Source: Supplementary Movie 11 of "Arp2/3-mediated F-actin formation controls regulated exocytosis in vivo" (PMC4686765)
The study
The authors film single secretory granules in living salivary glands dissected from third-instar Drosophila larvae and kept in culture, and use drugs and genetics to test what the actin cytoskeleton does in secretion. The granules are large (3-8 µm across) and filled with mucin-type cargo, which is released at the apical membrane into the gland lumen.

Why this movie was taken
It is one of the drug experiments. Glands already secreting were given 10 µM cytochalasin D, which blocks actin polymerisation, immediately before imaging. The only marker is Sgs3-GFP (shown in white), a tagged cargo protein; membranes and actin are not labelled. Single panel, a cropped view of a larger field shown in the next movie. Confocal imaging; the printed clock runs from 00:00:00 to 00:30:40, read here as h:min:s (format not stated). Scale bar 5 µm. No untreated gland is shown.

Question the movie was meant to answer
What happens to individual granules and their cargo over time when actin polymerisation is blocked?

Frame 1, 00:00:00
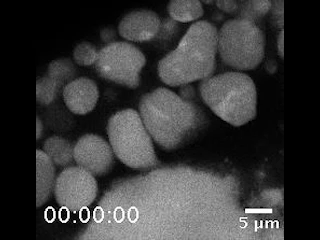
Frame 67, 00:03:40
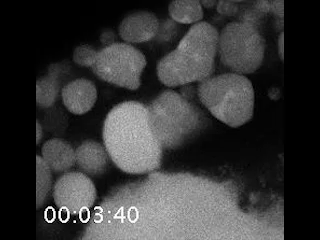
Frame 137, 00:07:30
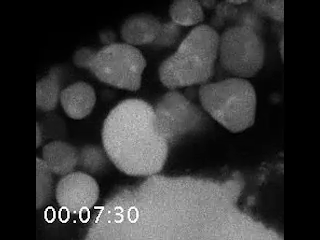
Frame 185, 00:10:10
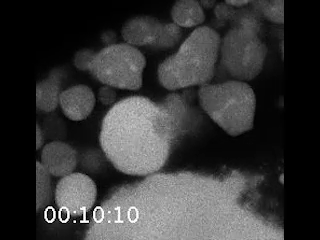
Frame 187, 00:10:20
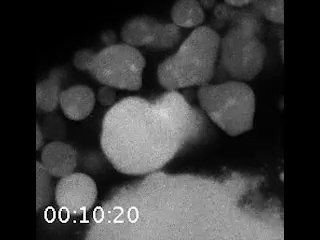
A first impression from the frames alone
Fusion converges on one hub: dim granules touch each other for half an hour without obvious fusion, while the bright compartment takes in three. Seen: the bright compartment gains neighbours at 00:10:20, 00:26:10 and 00:29:50, and the other event is also between a bright and a dim granule. No dim-dim pair visibly fuses, although many are in contact. The third granule lies against the compartment for roughly ten minutes before joining, so contact alone is not enough. Two of the three events follow the apparent broad opening to the lumen. Inference: opening may give the compartment apical identity (lipids or target SNAREs) that makes it a fusion acceptor, normally hidden by its actin coat. Dim-dim fusion would not produce a pH step, so such events could be missed, and the sample is small.

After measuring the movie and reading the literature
Three granules join one already bright compartment
With actin blocked in one fly salivary gland, three storage granules visibly joined one already bright compartment over 30 minutes while eleven pairs of touching dim granules showed no clear joining, but for seven of those pairs this marker could not have settled the question.

Two tests this claim needs could not be run: a membrane marker to see unopened granules merge, and an apical lipid or SNARE marker to test the proposed cause. What follows is one gland for the comparison and two glands for the basic behaviour.

With actin assembly blocked, an opened granule does not empty; it swells and collects neighbours. All three in-plane mergers whose partner can be identified are with one bright compartment, at 10:20, 26:10 and 29:50. Each granule jumps to the compartment's brightness within 10 seconds and the outlines join. Of five in-plane brightenings, four touch a bright compartment; the fifth, at 27:20, has no bright neighbour in plane, so its partner is unknown.

Three is probably a minimum. The compartment also brightens in steps without a visible partner while lumen and neighbours do not. I infer out-of-plane joining, with caution: the step detector missed one of the three visible mergers and the compartment moved during one step. The granules that waited about ten minutes in contact are the first and second; the third kept a gap until it joined.

None of eleven touching dim pairs clearly merged in about 140 pair-minutes. Only four, about 69 pair-minutes, are demonstrably separate. Seven are unscorable, and in two the smaller granule disappears, which could be silent merging or drift. Against 3 mergers in 22-31 pair-minutes with the compartment, the four scorable pairs still favour a preference, but weakly and with shared granules.

'One hub' is a cropping effect: the full field contains several. In the latrunculin gland dim granules also join enlarged compartments; there one pair of opened-looking compartments merges and another stays pressed together about 18 minutes. Opening alone therefore does not make a contact fuse. Sampled frames of the Arp3-depleted gland show no obvious compound fusion, as the paper says.

The best explanation is ordinary sequential compound exocytosis exposed by loss of actin. The source paper reports it under both drugs, outlines these granules in Supplementary Fig. 5a, and proposes actin as the barrier. PMC10501449 describes consecutive fusion onto an already fused vesicle in the same gland after BAR-protein knockdown. What remains new is only the comparison per minute of contact with unopened pairs. Greater size and pressure, or simple failure to see dim-dim mergers, remain serious rivals. Apical identity as the cause is untested.

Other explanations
1. Detection bias: dim-dim mergers give no brightness step and little reshaping. For: 7 of 11 pairs unscorable, 2 with a vanishing smaller member; homotypic fusion is reported in maturing glue granules (PMC9813115, PMC10099382, abstracts). Against: 4 pairs stay separate; the upper pair that looked merged was not, since only its right half brightened (left stayed 31-43). About 35%.
2. Size, pressure or position: the hub is large and swelling (about 2100 px at 2:20 to 6500 px at 20:00), so contact is larger and tighter. For: two opened-looking compartments in Movie 9 stay pressed together from about 5 to 23 min without merging, so opening alone is not enough. Against: one bright pair there does merge. Contact area was not measured. About 35%, compatible with the main explanation.
3. Each granule opening separately to the lumen out of plane. Against: outlines merge directly with the hub. Under 5% for the three; quite possible for 19:20 and 27:20.
4. Splice, gain or focus artefact. Against: changes are confined to granule or hub. Under 3% for the three mergers; perhaps 20% for the smaller hub steps, which could include movement.

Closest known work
Nearest besides the source: PMC10501449 (passages opened). Same gland; SNX1, SNX6, CenB1A or Syndapin knockdown makes vesicles fuse consecutively to one already fused to the cell membrane, rare in wild type. Same geometry; different trigger, and no comparison with unopened pairs in the passages read. PMC4686765 (source, opened): the same events under drug. PMC7348895 (review, passages opened): fused zymogen granules persist, likely to permit secondary fusion. PMC10038153 (opened, no match for compound fusion). Abstract only: PMC5681557 (mast-cell compound exocytosis, Rab5 and SNAP23 on granules), PMC9813115 and PMC10099382 (homotypic fusion in glue-granule maturation). SNARE diffusion into fused granules in acinar and beta cells is recalled from memory, not checked. Left as new: only the per-contact comparison with dim-dim pairs, in one gland.

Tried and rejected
Valley depth as a fusion detector for all dim pairs: rejected, visibly separate pairs score near 1; usable only where a valley persists or returns (4 of 11). The elongated upper pair as dim-dim fusion: rejected, only one half brightened. Focus or gain as the cause of hub steps: disfavoured by lumen and neighbour controls, although the step detector missed one of three known mergers. 'Granule 3 waited ten minutes in contact': not supported; granules 1 and 2 did. LL-D and g2-g2s: could be silent merging or drift out of focus, unresolved. Movie 15: no cargo marker, not scored.

